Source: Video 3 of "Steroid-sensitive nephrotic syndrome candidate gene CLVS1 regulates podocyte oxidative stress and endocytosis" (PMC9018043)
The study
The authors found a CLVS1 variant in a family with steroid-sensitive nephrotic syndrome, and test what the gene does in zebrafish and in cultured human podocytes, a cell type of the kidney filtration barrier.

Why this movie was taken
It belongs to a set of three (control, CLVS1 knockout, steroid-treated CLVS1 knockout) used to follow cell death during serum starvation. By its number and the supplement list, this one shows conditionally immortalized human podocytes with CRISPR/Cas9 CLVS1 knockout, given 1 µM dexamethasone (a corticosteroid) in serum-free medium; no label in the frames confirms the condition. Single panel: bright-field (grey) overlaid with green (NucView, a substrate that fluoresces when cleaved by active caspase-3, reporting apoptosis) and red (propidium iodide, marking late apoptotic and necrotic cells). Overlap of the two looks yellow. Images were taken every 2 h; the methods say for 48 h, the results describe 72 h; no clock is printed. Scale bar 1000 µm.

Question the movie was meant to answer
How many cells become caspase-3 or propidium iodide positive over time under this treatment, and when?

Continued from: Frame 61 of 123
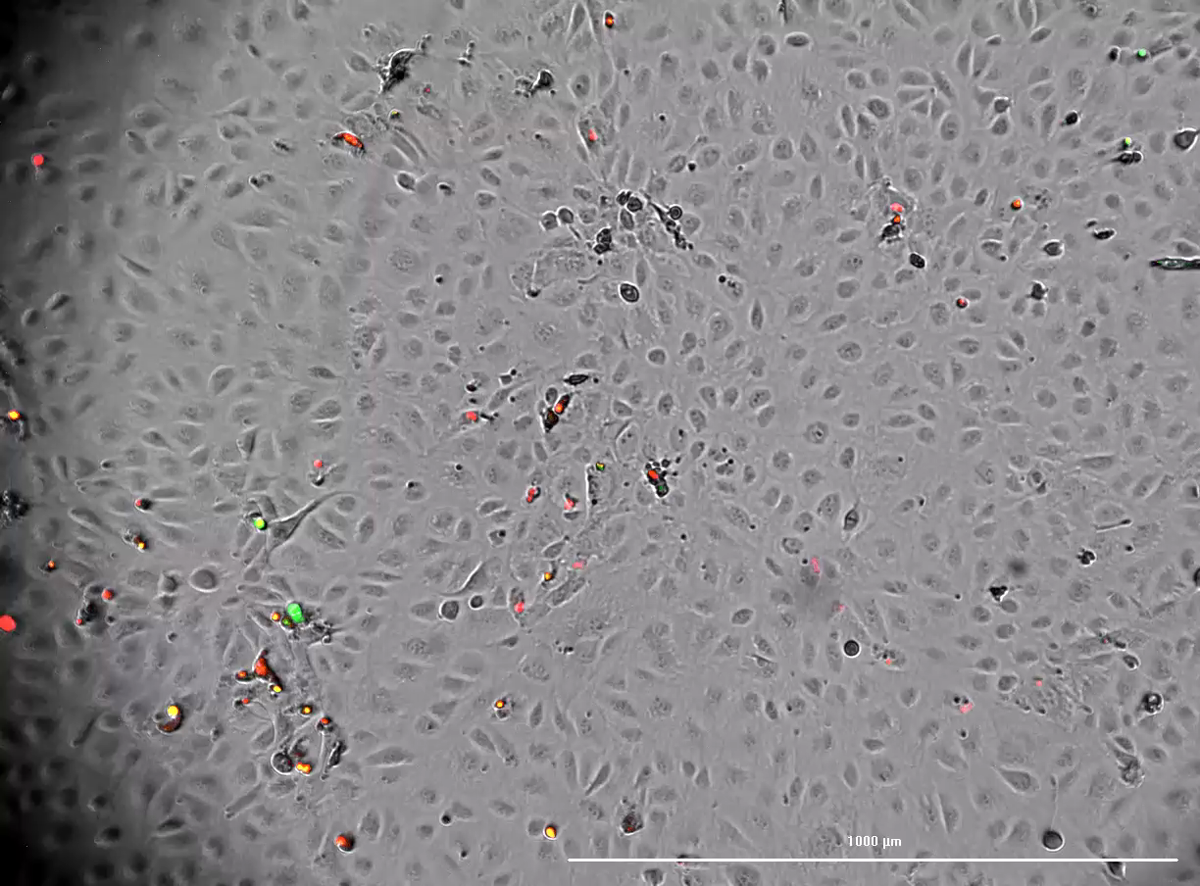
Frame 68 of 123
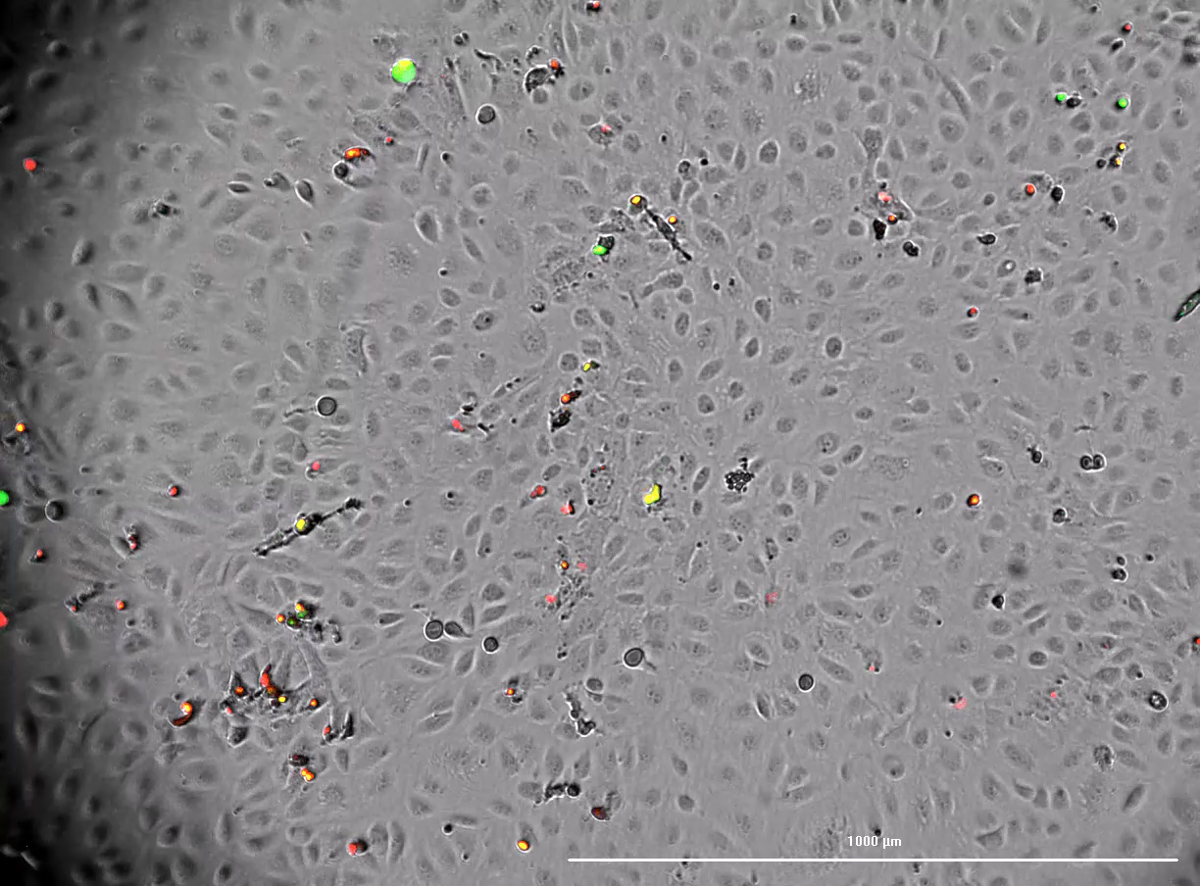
Several podocytes now go through apoptosis close together, and caspase activity still gives way to membrane failure within about two imaging steps (roughly 4 h). The round, unlabelled bodies around the branched cell above centre become NucView-positive, then some gain propidium iodide while one still excludes it. Near the centre, a large dying sphere carries both dyes, then condenses. To one side of it, a cell with no obvious earlier blebbing shows NucView, then propidium iodide, so blebbing can be too brief to catch.

The large NucView-only body near the dim margin rounds up, then shrinks to small dual-labelled pieces, probably by secondary necrosis, so it was not a durably sealed fragment. The neighbouring long-process cell collapses into a blebbed strand around a body that now carries both dyes; whether this is the cell's own nucleus or the attached fragment is unclear. The long-unlabelled blebbed cell near the upper edge becomes a brightly NucView-positive sphere.

Other blebbed cells remain unlabelled, and most of the sheet stays spread.

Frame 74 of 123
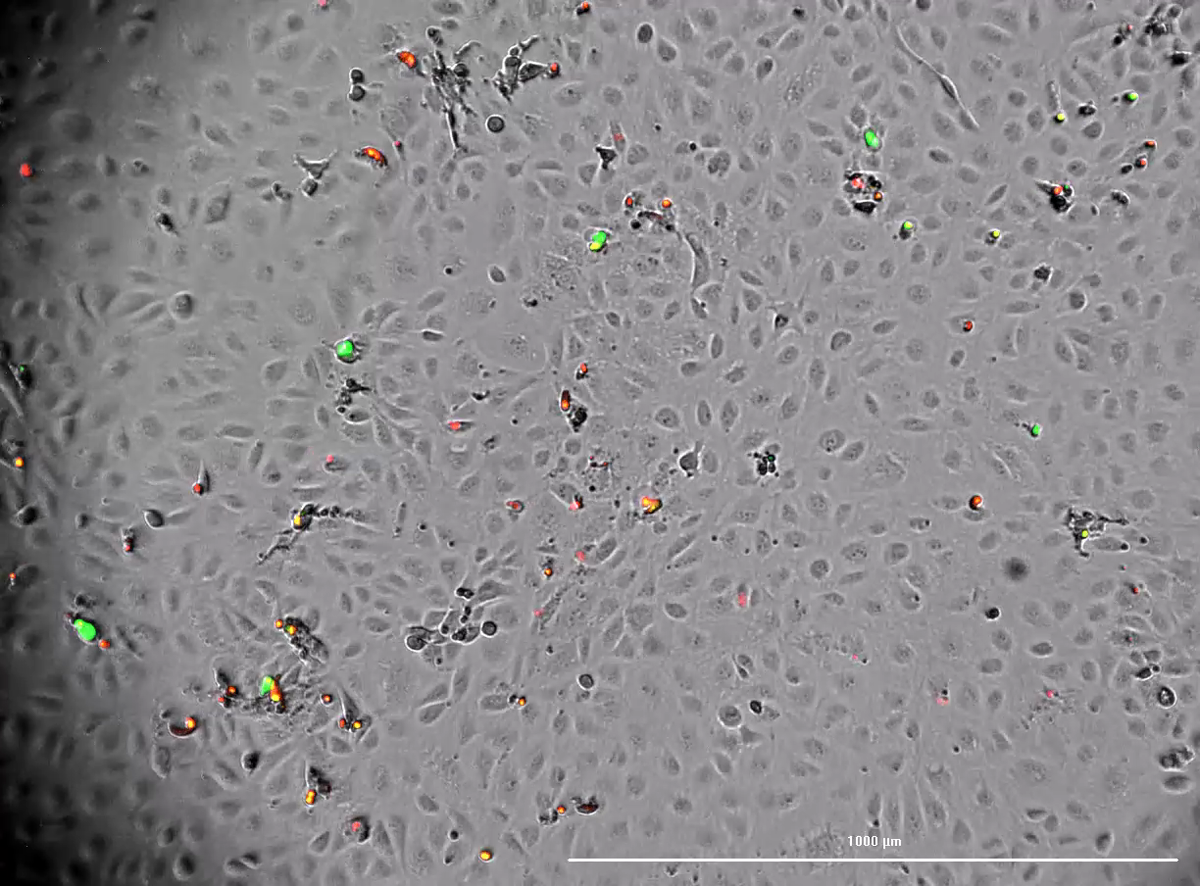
Podocyte death is picking up locally, with several spread cells going from collapse to strong caspase-3 activity over about two imaging steps (roughly 4 h at the stated spacing). Near the dim margin, a podocyte retracts and blebs around a propidium iodide-positive corpse, and one image later a large, bright NucView body sits there. A cell farther inward rounds, collapses into blebs and then shows a NucView-positive sphere. Another, toward the opposite upper edge, does the same beside older dead cells.

A large podocyte near the upper edge also collapses beside a corpse, still unlabelled. Repeated death next to corpses makes shared local stress or signals from dying neighbours more plausible, but chance in a dense sheet remains possible.

Membrane failure still varies in timing: the bright sphere near the upper edge is mainly propidium iodide-positive one image later, whereas the NucView body above centre gains only partial overlap. Most of the sheet survives.

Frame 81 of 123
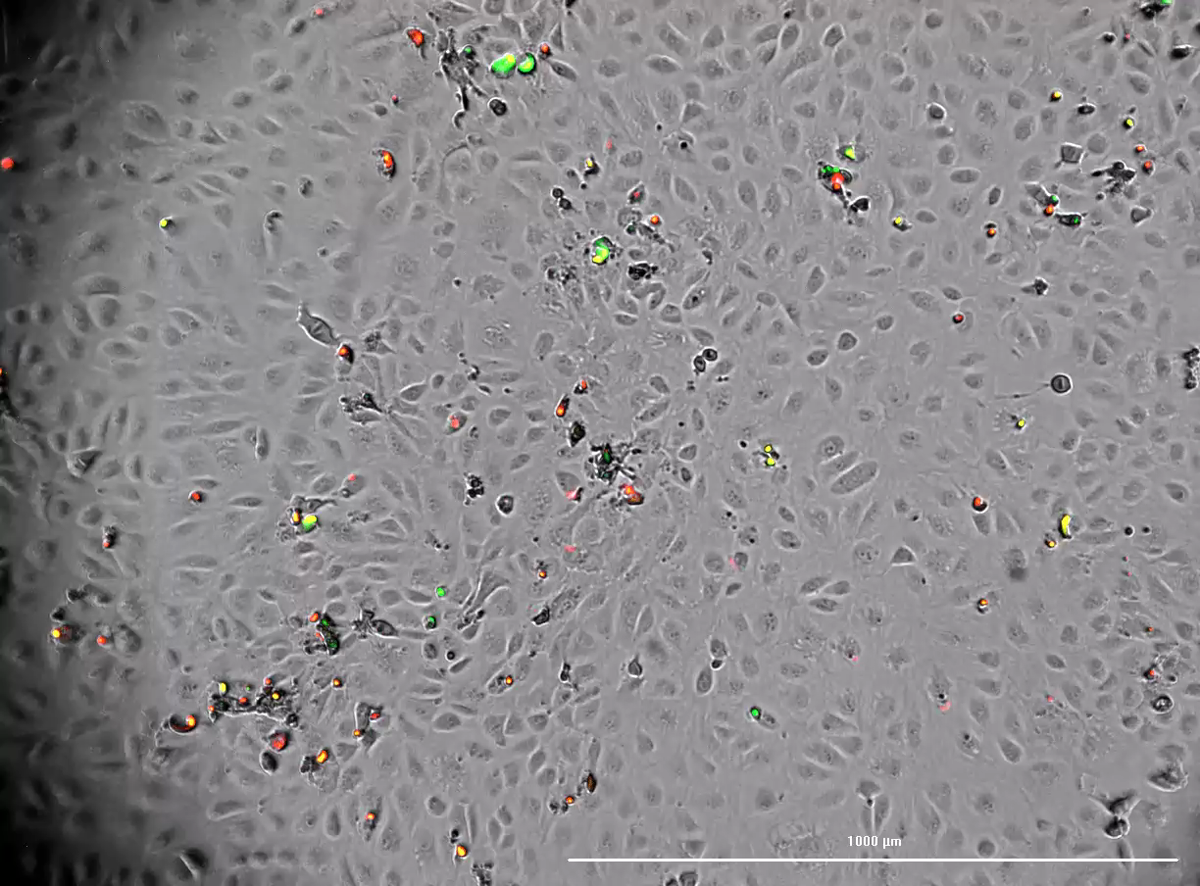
Apoptosis now turns over quickly among the recently collapsed podocytes. The large NucView body near the dim margin, and the bright sphere farther inward, take up propidium iodide and shrink within about one imaging step (roughly 2 h). The collapsed cell at the upper edge, last seen unlabelled, gains two bright NucView bodies that begin taking up propidium iodide one image later. The NucView body above centre still shows only partial overlap, so membrane failure remains uneven.

The long-process cell gains a second NucView body beside its dual-labelled one, making it likelier that the first was the attached fragment, though a breaking nucleus could look the same. Near the centre, a podocyte collapses beside a corpse with only weak NucView signal.

Small NucView-positive bodies now appear where the tethered smooth spheres were, so some of those I had linked to division were probably dying. Elsewhere, a round cell on a thin tether shows a central dark bar resembling a metaphase plate, so division probably continues. Most of the sheet survives.

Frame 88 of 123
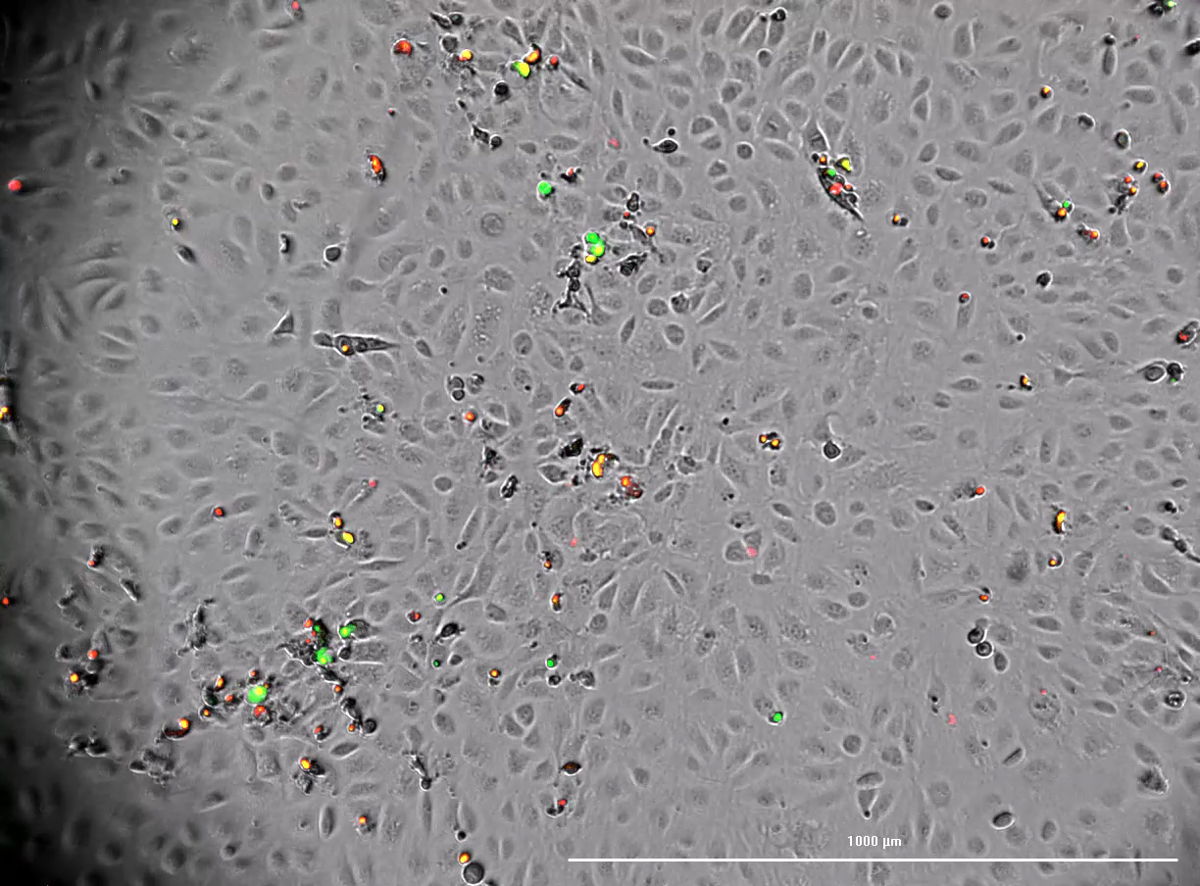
Podocytes now pass through apoptosis at clearly different rates side by side. The cell near the centre, weakly NucView-positive beside its corpse, becomes strongly dual-labelled and then mainly propidium iodide-positive within about two imaging steps (roughly 4 h at the stated spacing). A dark, retracted neighbour nearer the lower edge goes from unlabelled through NucView to membrane failure in the same time. By contrast, the body above centre breaks into lobes that still overlap only partly, and a lone NucView-positive cell low in the field, first labelled about 10 h ago, still excludes propidium iodide.

Three bright NucView bodies appear among the older remains near the lower dim margin, one from a spindle-shaped neighbour that was still unlabelled an image earlier. This adds to the clustering of deaths, without showing that corpses cause them.

Of the small bodies where the tethered spheres were, one gains propidium iodide and another does not. The metaphase cell is replaced one image later by two adjoining, unlabelled cells, so it completed division. Most of the sheet stays spread and unlabelled.

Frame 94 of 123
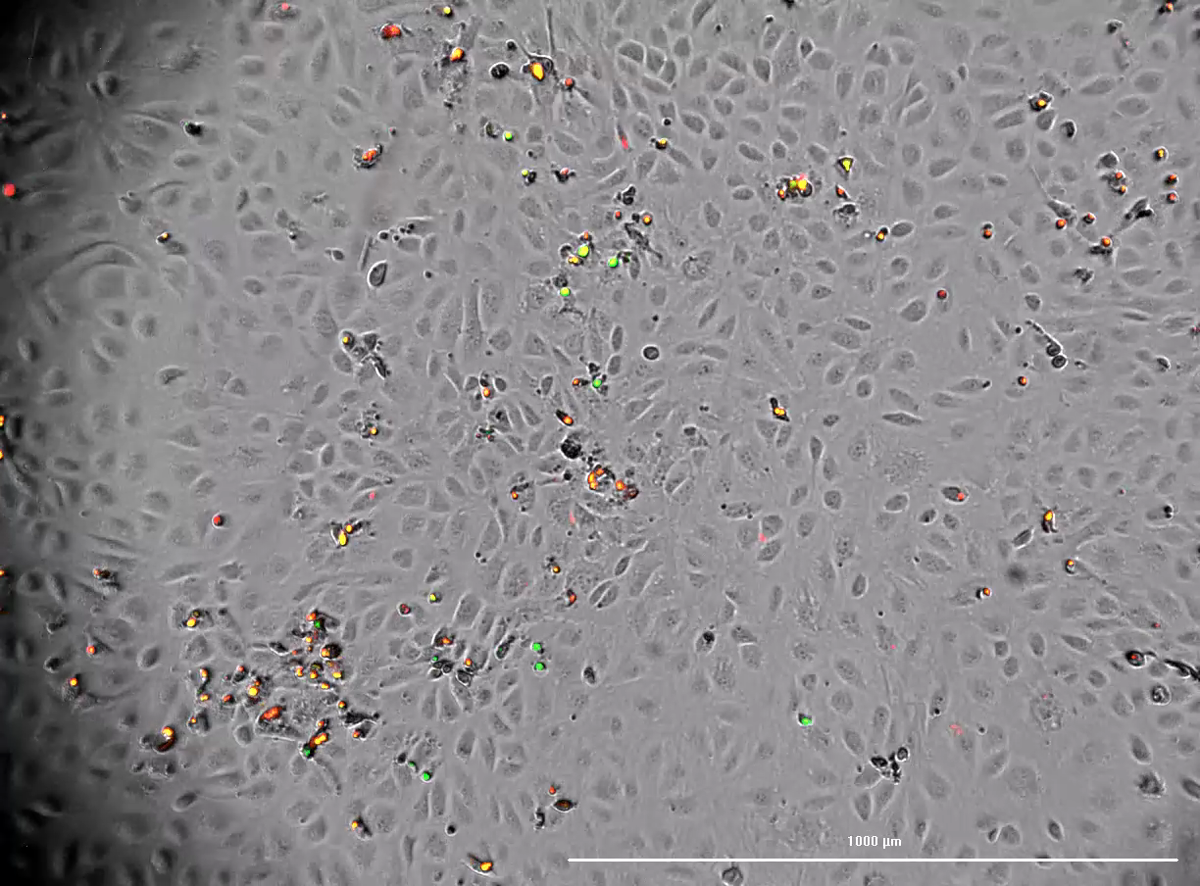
Apoptosis now finishes in the cluster near the lower dim margin, where the bright NucView bodies break into small pieces carrying both dyes and then become mainly propidium iodide-positive over about two imaging steps (roughly 4 h at the stated spacing). The collapsed cell in the upper part of the field likewise becomes strongly dual-labelled.

More blebbed podocytes cross the threshold of detectable caspase activity. One beside the cluster stays unlabelled until the last image, then carries both dyes, so its NucView-only phase fits within one step. Another, just below, gains NucView alone, as do remains above centre. New blebbed bodies among neighbours between the cluster and the centre carry mixed labels.

Above the cluster, a spindle-shaped podocyte lying against an older dual-labelled corpse collapses into dark pieces without any new label, another death that begins with contraction beside remains. By contrast, the lone NucView-positive cell low in the field still largely excludes propidium iodide, showing slow membrane failure. Another cell toward the lower edge has collapsed into dark, unlabelled spheres, probably early death. Most of the sheet remains spread and unlabelled.

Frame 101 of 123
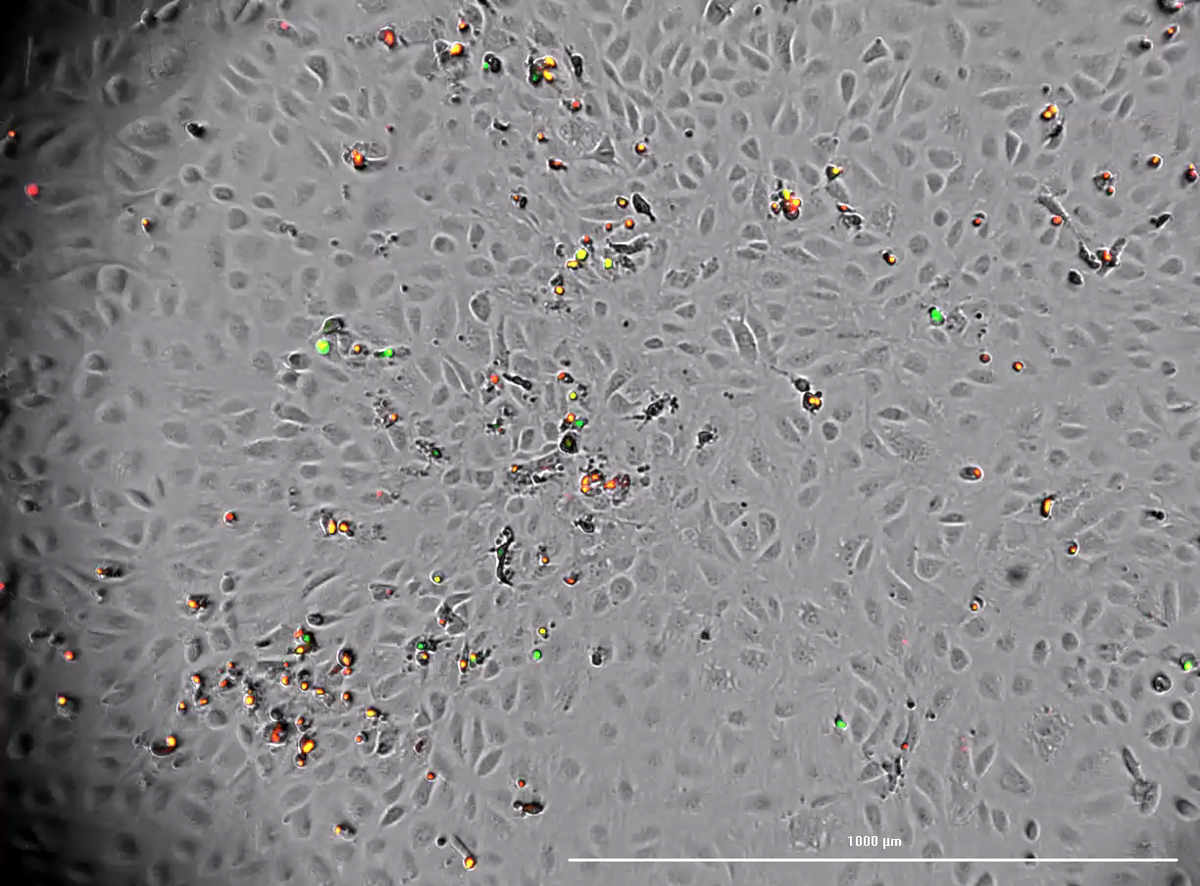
Caspase activation is spreading to more of the already collapsed podocytes, including cells outside the main clusters. Above the lower dim-margin cluster, remains with little label gain a large, bright NucView sphere, which begins to take up propidium iodide one image later as a second NucView body appears nearby. Between that cluster and the centre, another bright sphere gives way to small dual-labelled pieces in one step (roughly 2 h at the stated spacing). Remains above centre that were NucView-only now carry both dyes.

Caspase signal still follows collapse: far from the dim margin, a blebbed cell gains a NucView body one image after collapsing, and a dark, contracted strand near the centre gains only weak signal. Of the dark spheres toward the lower edge, one gains NucView, then shows propidium iodide with almost no NucView by the next image, so this collapse was apoptotic. The other pieces there break up unlabelled, so dye counts do not capture every fragment.

Membrane failure stays uneven. Of two adjacent NucView bodies, one gains propidium iodide and the other does not; the lone cell low in the field still largely excludes it. Most of the sheet stays spread.

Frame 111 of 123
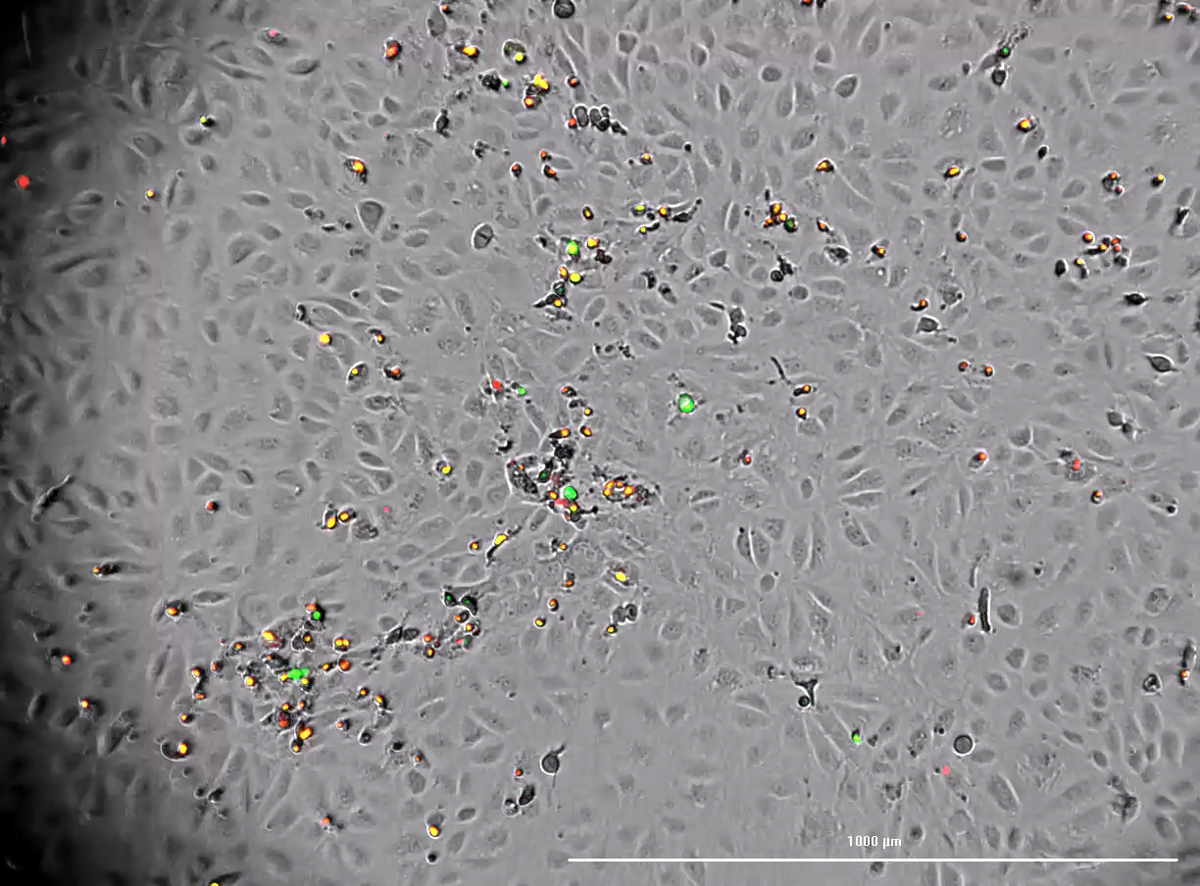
More podocytes collapse and die, and weak caspase signal again proves to be an early stage. The dark, contracted strand near the centre becomes brightly NucView-positive by the next image, then gains propidium iodide over about two more (roughly 4 h at the stated spacing). The paired bodies above the lower dim-margin cluster and the blebbed cell far from it also reach membrane failure.

Collapse still feeds this supply. A blebbed strand right of centre, unlabelled for several images, condenses into a large NucView sphere, while a shrunken cell toward the lower edge goes from unlabelled to overlapping signal in one step. New NucView bodies appear inside the dim-margin cluster, but one also arises near the quieter upper dim margin. The lone low cell, about a day after its first NucView signal, is only now letting in a little propidium iodide.

One round pair darkens and gains weak NucView signal, so round pairs alone are unreliable evidence of division. A round cell with a central bar still suggests metaphase. Most of the sheet stays spread and unlabelled.

